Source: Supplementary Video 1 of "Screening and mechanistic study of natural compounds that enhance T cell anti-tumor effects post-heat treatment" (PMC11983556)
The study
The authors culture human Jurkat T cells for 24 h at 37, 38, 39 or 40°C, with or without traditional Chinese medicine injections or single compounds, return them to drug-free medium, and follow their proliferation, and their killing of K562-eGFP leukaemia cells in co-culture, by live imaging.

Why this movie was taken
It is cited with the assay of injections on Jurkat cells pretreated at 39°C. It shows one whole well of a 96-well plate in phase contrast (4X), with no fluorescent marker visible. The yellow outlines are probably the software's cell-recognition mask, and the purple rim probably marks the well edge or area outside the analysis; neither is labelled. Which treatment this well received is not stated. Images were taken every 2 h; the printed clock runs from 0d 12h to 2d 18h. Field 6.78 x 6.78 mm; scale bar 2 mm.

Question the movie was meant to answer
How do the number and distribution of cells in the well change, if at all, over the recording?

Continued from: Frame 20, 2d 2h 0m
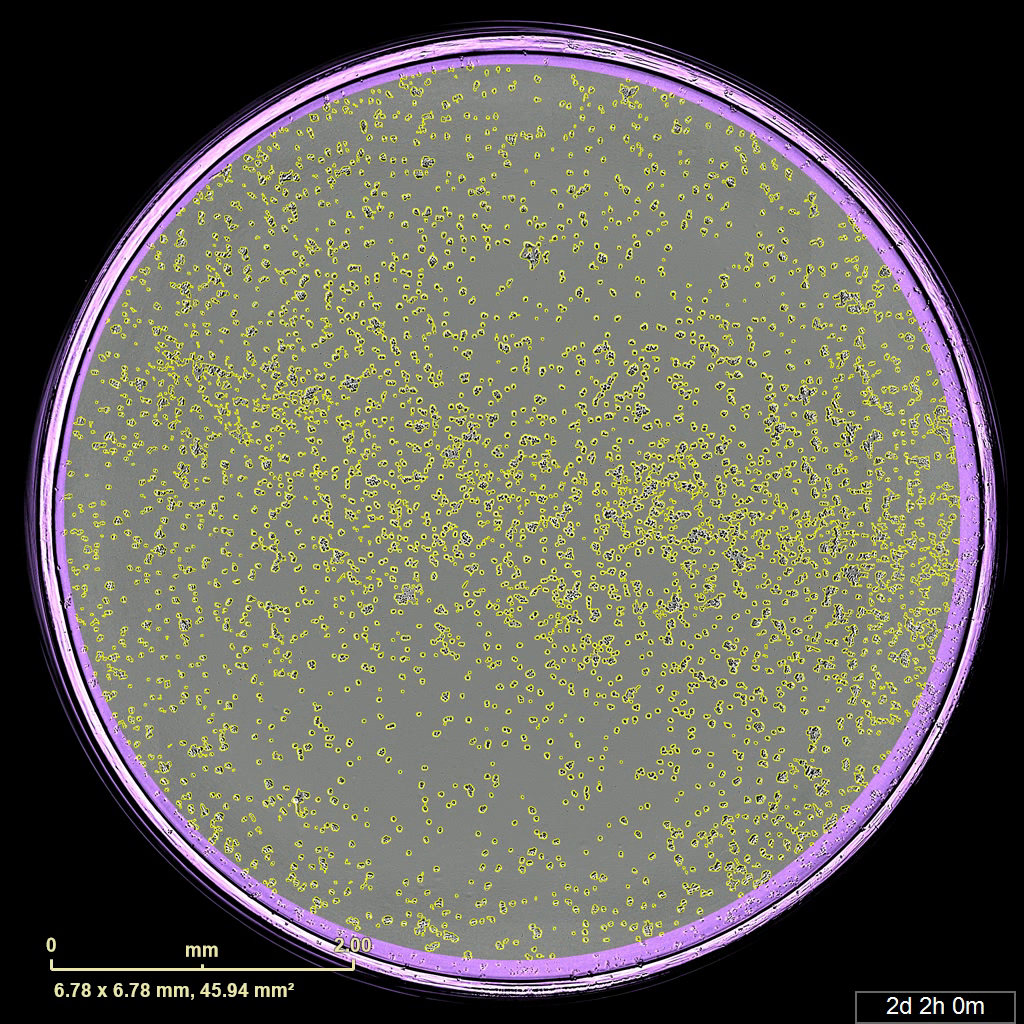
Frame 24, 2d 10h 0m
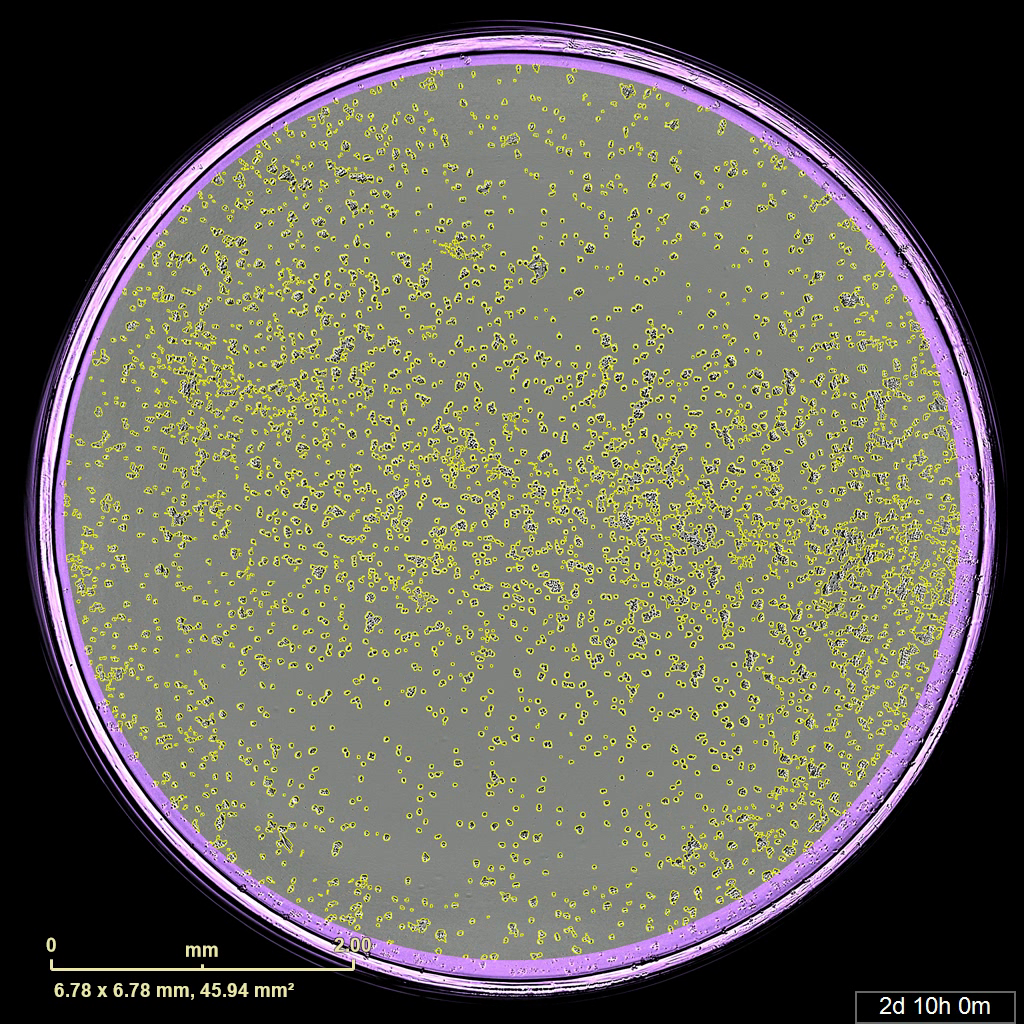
The Jurkat population is probably still growing, but over these eight hours the new arrangement is mainly one of crowding and clumping in places that drift never erases. Cover in the strip beside the denser wall rises from about 35% to 43%, the central band also thickens, and the patch in the formerly sparse half persists, while the floor above the band on the denser side loses cells and the floor low in the well stays thin. The recurring pattern suggests similar medium flow or tilt repeatedly carrying loose cells to the same places. Dense clumps become about 40% more numerous. Inward from the denser wall, clumps present from about 2d 6h have become a larger, elongated aggregate by 2d 10h, too quickly for division alone, so neighbours probably joined it.

The clump above the centre shifts only about 0.1 mm and stays compact, again suggesting strong cohesion, perhaps with light attachment. Clusters of very small outlines appear and disappear at different sites within two hours, which favours transient gatherings or mask splitting over accumulating dead-cell fragments. Covered floor rises about 5%, but clumps hide cells; allowing for their packing the gain could be nearer 14%, still below the 17–26% expected for doubling in 24–36 h.

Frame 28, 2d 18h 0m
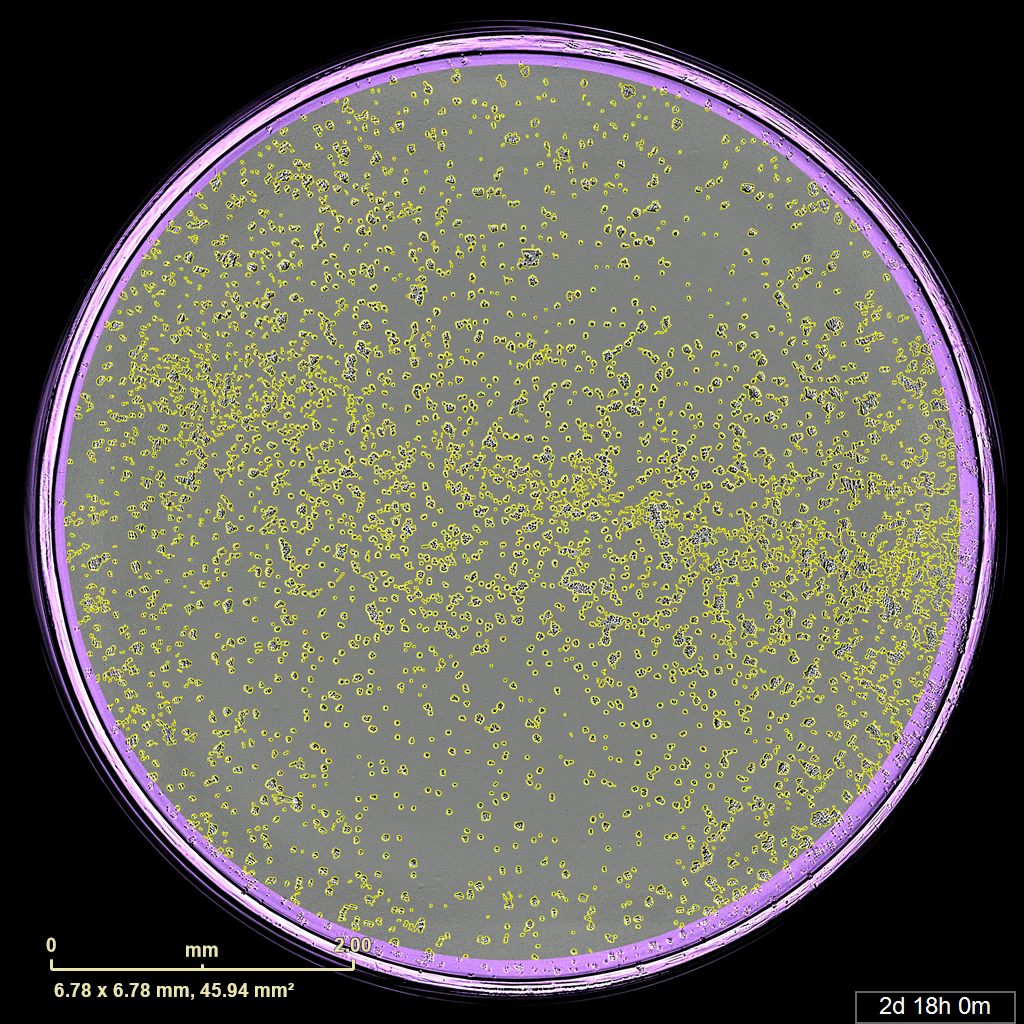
The Jurkat population keeps its uneven layout, and some cells now stay together for hours. Beside the centre, three large clumps can be followed from 2d 14h, one of them from 2d 12h. Two shift less than about 0.1 mm and the third about 0.15–0.2 mm while they change outline, as cohesive but deformable groups would. The clump above the centre also moves only about 0.1 mm. Homotypic adhesion or light attachment probably holds these groups, while others disperse. The elongated aggregate near the denser wall had shortened by 2d 12h, leaving a compact clump within about 0.1 mm of its place.

The patch in the once-sparse half thickens most, from about 37% to 45% cover. The strip beside the denser wall, by contrast, is no fuller than at 2d 10h; its outlines are fused and faint, and more cells lie beyond them in the rim that is not analysed. The floor above the central band and low in the well stays thin.

Across the recording covered floor rises from about 16.5% to 29%, and distinct dark cell bodies about 1.8-fold, without lasting depletion in most regions, so net proliferation is well supported. Clumps now hold over three fifths of the covered floor and hide cells; allowing for that, growth is probably near twofold, a doubling time of about 50 h. That is slower than the three- to fivefold expected from doubling every 24–36 h, although a threefold rise cannot be ruled out if clumps are densely packed.

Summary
Jurkat cells are leukaemic T cells that divide without antigen and settle on plastic without firm anchorage. Their layout therefore reflects division, loss, adhesion between cells, and transport by medium or plate movement. At 0d 12h the population is sparse, mostly singles, pairs and small clumps, covering about one sixth of the floor and denser in one half. By 0d 18h cells have gathered into local aggregates too quickly for division alone; individual aggregates then break up and re-form, and clumps hold about a third of the covered floor until 1d 6h. Up to 1d 14h more cells occupy the margins and the sparse half while the central crowd thickens, which favours net proliferation. From about 1d 6h clumping climbs steadily, to half of the covered floor by 1d 22h and over three fifths by 2d 18h. By 2d 2h cells are concentrated in a central band, a strip beside the denser wall and a patch in the once-sparse half, a layout still present at 2d 18h. The floor above the band on the denser side and low in the well stays thin. Many contacts are transient, but some large clumps persist for hours, probably through homotypic adhesion or light attachment.

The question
The movie answers this largely. Distribution clearly changes: the scattered, one-sided population at 0d 12h becomes a clumped one, gathered in a band with two crowded side regions. Cell number also rises. Covered floor grows from about 16.5% to 29%, and distinct dark cell bodies about 1.8-fold, and only small areas lose cells. The exact rise is less certain: clumps hide cells, the mask may split or merge them, the rim is not analysed, and no division is resolved. Allowing for packing, growth is probably near twofold in 54 h, with about 1.6-fold to threefold possible. That implies a doubling time of about 50 h, slower than the 24–36 h of a healthy culture, though the fastest estimate still reaches that range. The rise in cover slows after 1d 14h, but increasing clumping could explain this without slower division. With no stated treatment or control well, neither heat nor a drug effect can be judged; in other work Jurkat growth was not detectably changed at 39.5°C (PMC3395604).

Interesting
First, the same regions stay crowded or thin while individual cells move: in most places the local arrangement of cells is unrecognisable after two hours. Recurring convection, tilt or plate acceleration could carry loose cells along similar paths; local differences in growth are less likely. I am fairly confident of the pattern, less so of its cause. Inert beads of similar size and density, or a rotated plate, would test it.

Second, one large, ridged clump can be followed from 0d 18h, and probably from its place against the upper wall at 0d 12h, to 2d 18h. It travels about 1 mm to a site above the centre, mostly before 1d 12h, and then barely moves, while many neighbours disperse. Because it travels whole, cohesion matters more than anchorage at first; it may hold more adhesive cells, or cells stuck to a particle. Its identity is probable given the two-hour sampling. Faster imaging, LFA-1 or ICAM blockade and a non-adhesive coating would separate these explanations.

Third, clumping rises faster than cell cover. Part of this is chance contact in crowded regions, since cells scattered at the same local density would also touch more often. At every stage examined, however, real clumping exceeds that expectation, so adhesion or daughters staying together probably contributes. A count that resolves cells inside clumps, after gentle dispersal or with a nuclear dye, would show how much of the growth they conceal.

